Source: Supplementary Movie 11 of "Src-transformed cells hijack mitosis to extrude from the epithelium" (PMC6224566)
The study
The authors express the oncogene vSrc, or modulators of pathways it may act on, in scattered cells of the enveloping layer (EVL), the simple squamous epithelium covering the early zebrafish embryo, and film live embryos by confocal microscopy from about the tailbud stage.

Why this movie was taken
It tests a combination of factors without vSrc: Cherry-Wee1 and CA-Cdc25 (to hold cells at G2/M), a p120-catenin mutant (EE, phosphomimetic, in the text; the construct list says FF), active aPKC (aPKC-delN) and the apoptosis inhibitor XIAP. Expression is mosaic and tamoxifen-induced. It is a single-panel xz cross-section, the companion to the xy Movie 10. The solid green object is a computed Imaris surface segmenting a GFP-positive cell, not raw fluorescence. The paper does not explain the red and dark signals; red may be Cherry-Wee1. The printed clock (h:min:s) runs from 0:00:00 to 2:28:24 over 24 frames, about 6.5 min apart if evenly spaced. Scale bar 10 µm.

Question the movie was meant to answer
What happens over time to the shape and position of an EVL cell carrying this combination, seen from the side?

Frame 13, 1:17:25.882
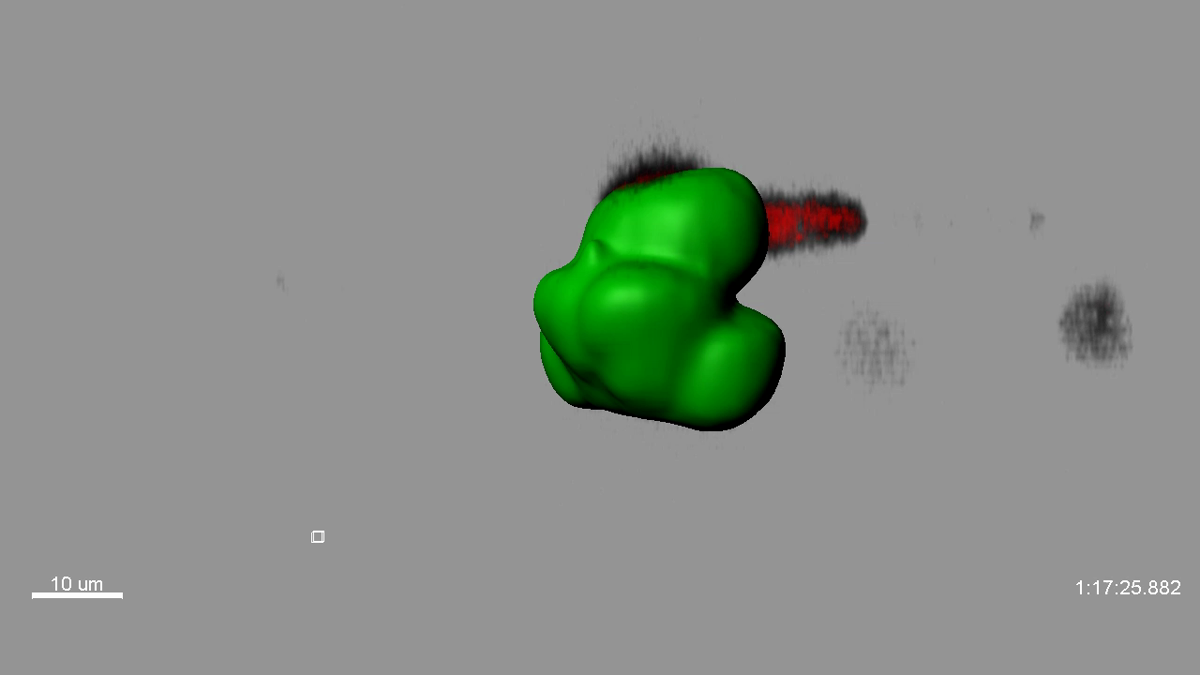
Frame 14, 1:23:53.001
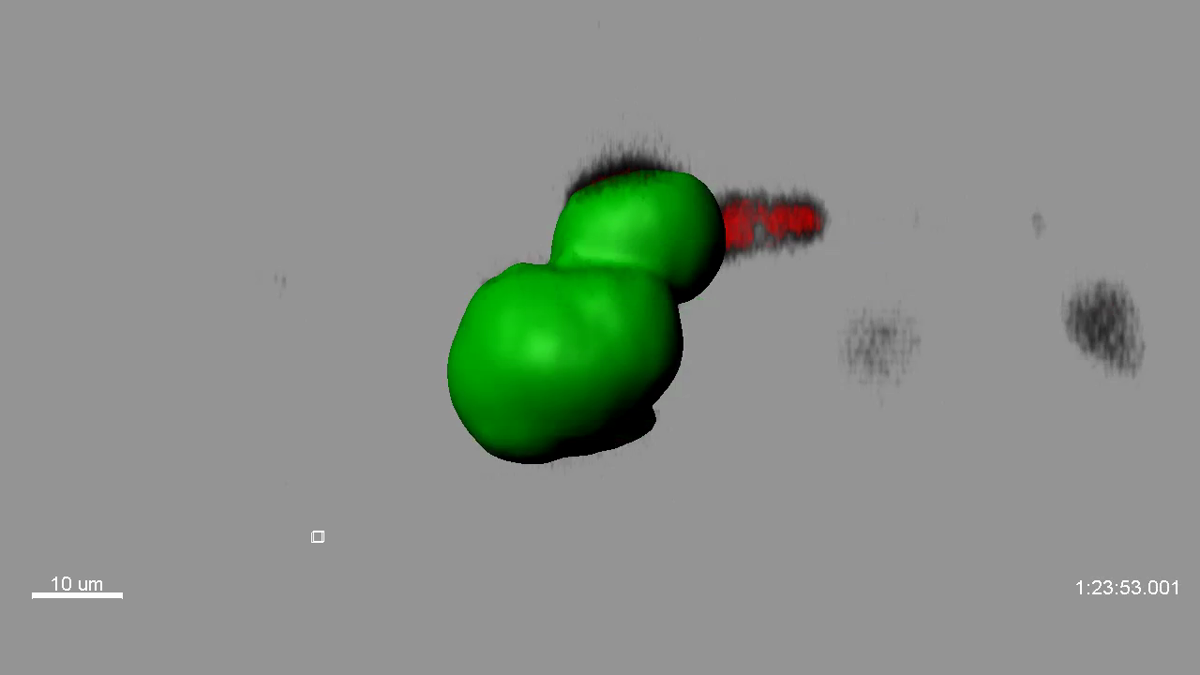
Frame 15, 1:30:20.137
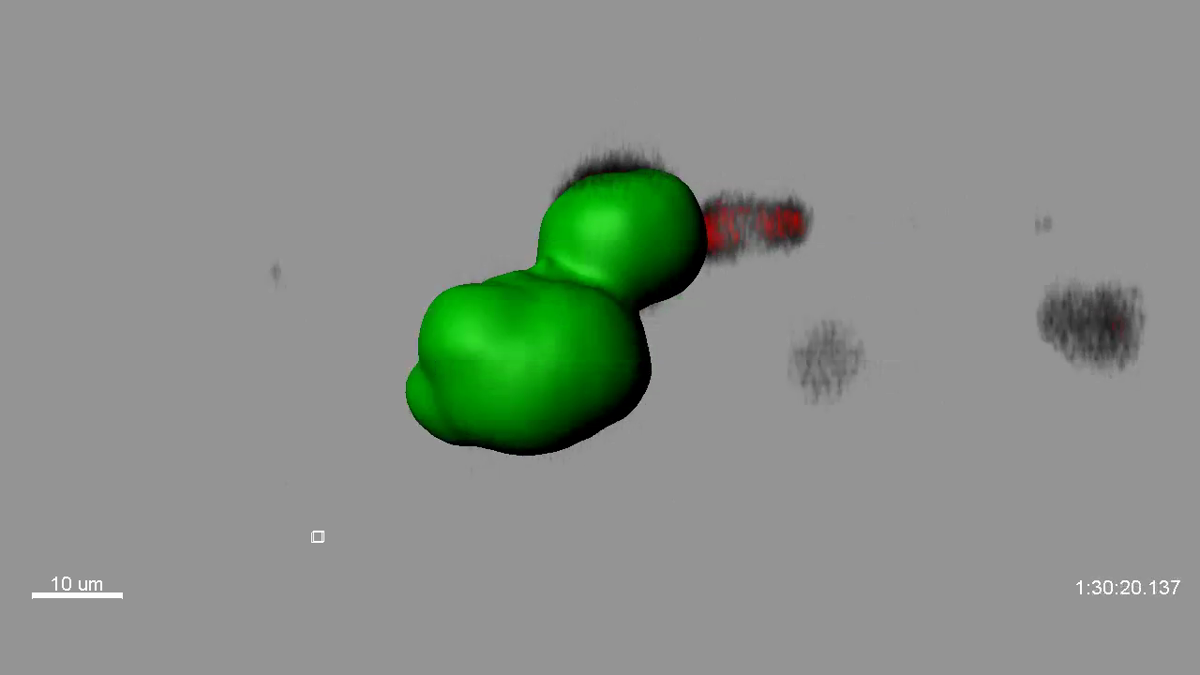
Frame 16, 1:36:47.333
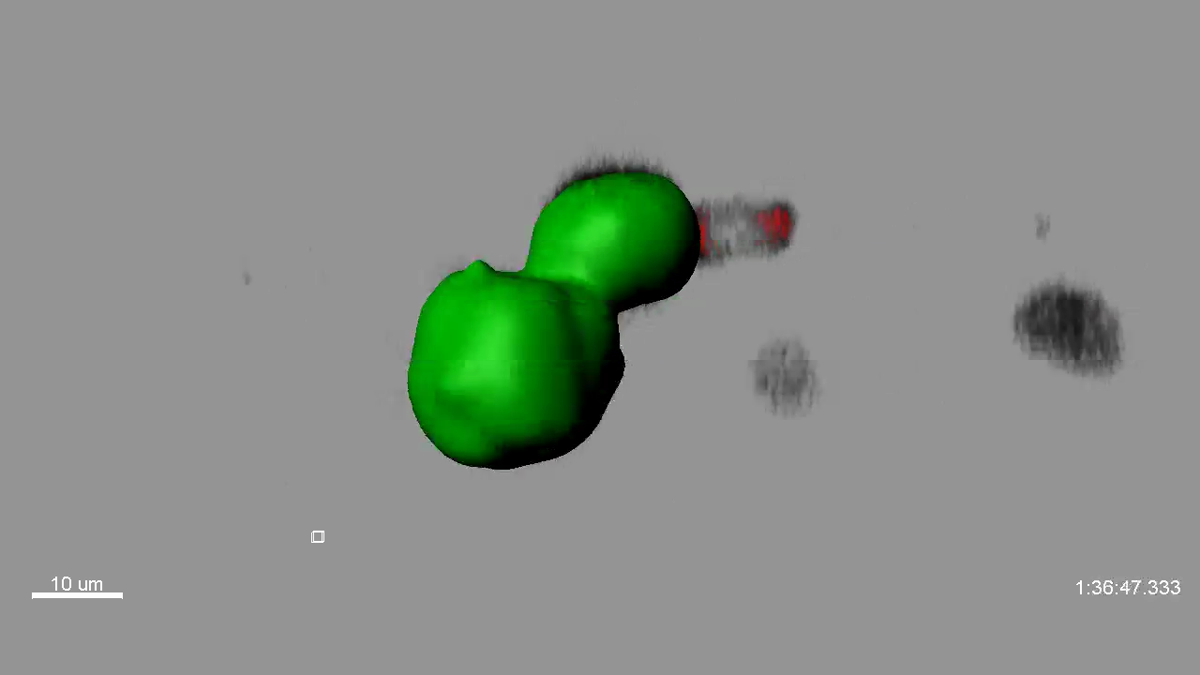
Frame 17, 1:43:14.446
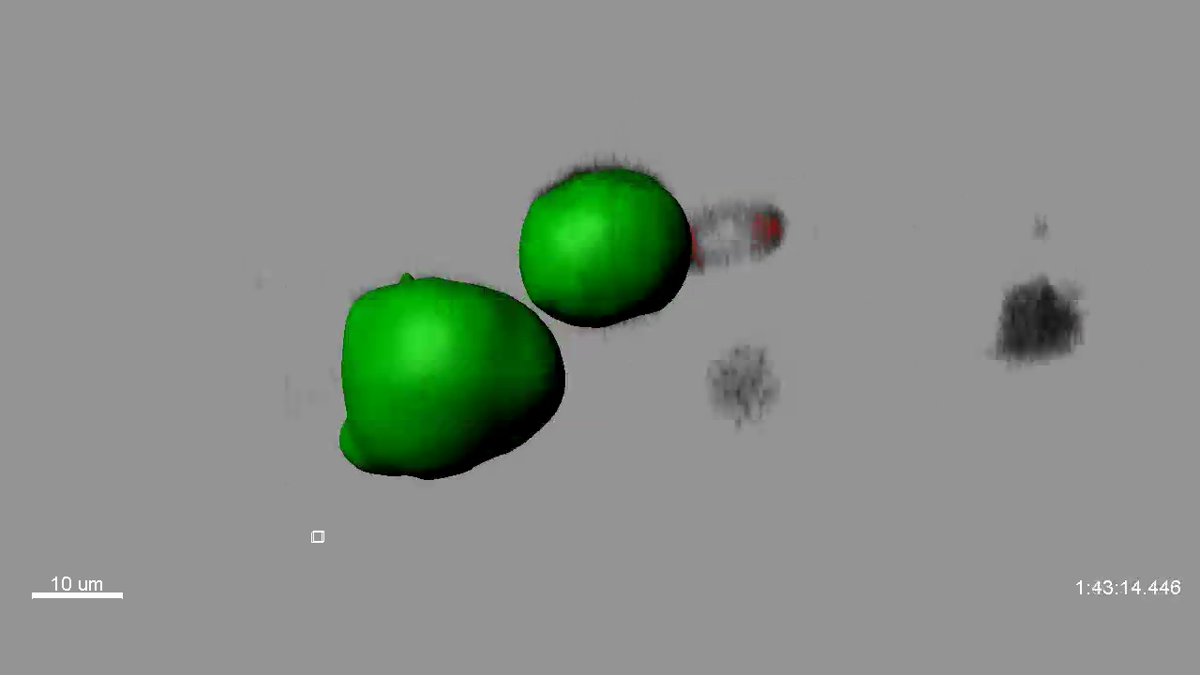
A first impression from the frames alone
One cell pinches into a nuclear body and a larger cytoplasmic body without visible nuclear division. The frames show a lobed cell resolving into two bodies joined by a neck of about 15, 12 and then 11 µm, which is gone at 1:43:14. According to the notes on the companion movie, the only Cherry-filled nucleus stays in the smaller apical part. Cytokinesis should segregate chromosomes to both halves, so this looks more like self-enucleation, with a ring or neck cutting cytoplasm from an undivided nucleus. If the G2/M pair activates the cortical programme of mitosis without the chromosome programme, furrowing could be uncoupled from segregation. That last step is inference.

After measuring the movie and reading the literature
Epithelial cell pinches in two, nucleus in one part
One fish surface cell given cell-cycle, junction, polarity and survival factors pinches into a smaller outer piece holding its only visible nucleus and a larger inner piece with none visible, an event the source paper already shows and explains as a misplaced cell-division ring.

What cannot be tested comes first. This cell carries no DNA, Anillin, myosin or spindle marker, so an 'anucleate' body and a 'ring' are inferences. Everything below about the split concerns one cell.

The split is real. In Movie 11 the cell becomes lobed at frame 13 and then has a neck of 14.3, 12.0 and 10.9 µm, gone as a neck by frame 17. Movie 10 shows the same bodies in raw fluorescence at the same times. The only Cherry-Wee1 nucleus goes to the smaller apical body, and a p120-GFP arc crosses the neck beside it. The visible part of the basal body shows no red-bright nucleus through frame 24.

Three measurements cut against a simple self-enucleation. The nucleus leaks: its red excess falls from 5.5-fold to 2.7-fold by frame 14. The basal body contains a patch dim in both channels, and a cavity at frame 23. It is also clipped by the edge of the volume from frame 19, so part of it is unseen.

Other cells support this only in part. Movie 2 (vSrc) splits into two large pieces but has no nuclear label. Movie 5 (vSrc, H2B) keeps one nucleus but sheds only small fragments. In Movie 9 an Anillin ring closes beside one nucleus, but that nucleus then disperses, and the paper calls that combination's extrusion fully basal and linked to cell death. None of the 3 shows a large split with the nucleus seen in one piece.

The best reading is the authors' own: a pseudo-cytokinetic ring cuts the cell before chromosomes separate. Fig. 9a,b show this very cell; the text reports a leaky envelope, no spindle in vSrc cells and apical inheritance of the nucleus. Whether the G2/M pair alone can start it is unsettled: Fig. 7f shows no ring, yet Supplementary Fig. 7B shows cells with that pair extruding, which the authors attribute to overexpression.

One detail seems unstated. The paper says the nucleus always goes to the larger apical part in vSrc cells. Here the nuclear part is about 23-35% of the volume, while the same method gives 75-82% for the upper part in Movie 2. With one cell on each side, this may be ordinary variation. The finding is therefore in the source paper and scores low.

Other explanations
1) Mis-oriented or failed mitosis with chromatin in both parts, about 8%. For: Cherry leaves the nucleus as at envelope breakdown; a patch in the basal body dim in both channels could be unlabelled chromatin. Against: no red nucleus re-forms in the visible part over about 45 min, though Wee1 import need not resume; no spindle seen in vSrc extrusion.
2) Fragmentation of a dying cell, about 10%. For: lobes at frame 13; apical piece fades by frame 18; the authors say G2/M-dependent basal extrusions were highly associated with cell death. Against: one ordered neck, basal body persists at least to frame 24, XIAP, no cleaved caspase-3 in Supplementary Fig. 8A (other fixed cells).
3) Two cells from the start, about 1%. Against: one outline and one nucleus before frame 13 in xy.
4) Imaris surface artefact, about 1%. Against: the same two bodies in raw fluorescence.

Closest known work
PMC6224566 (source, opened): nearest; same cell, same split, same explanation. What is left: the reversed size order in 1 cell.
PMC10958491 (opened): zebrafish skin asynthetic fission (citing Chan 2022): division without DNA replication, but nuclear material is divided haphazardly rather than kept whole.
PMC7366696 (abstract opening only): contractile actomyosin rings in erythroblast enucleation; physiological and in a different cell type.
PMC5177604 (abstract opening only): ECT2 targeting and furrowing in anaphase; not enucleation.

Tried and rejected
The first segmentation had no working scale; replaced by a check. Tracking the apical body after frame 18 jumped to the basal body; not used. Dim-zone rows that caught the apical body (frames 16-17, R ratio 0.78-1.1) are excluded; no dim zone passed threshold in frames 21, 23 and 24. Red in the nucleus is near saturation, so its early fall may be underestimated. My earlier statement that Fig. 7f contradicts the G2/M-alone step was too strong: Supplementary Fig. 7B shows cells with that pair extruding. My earlier use of Movie 9 as clean support was also too strong.

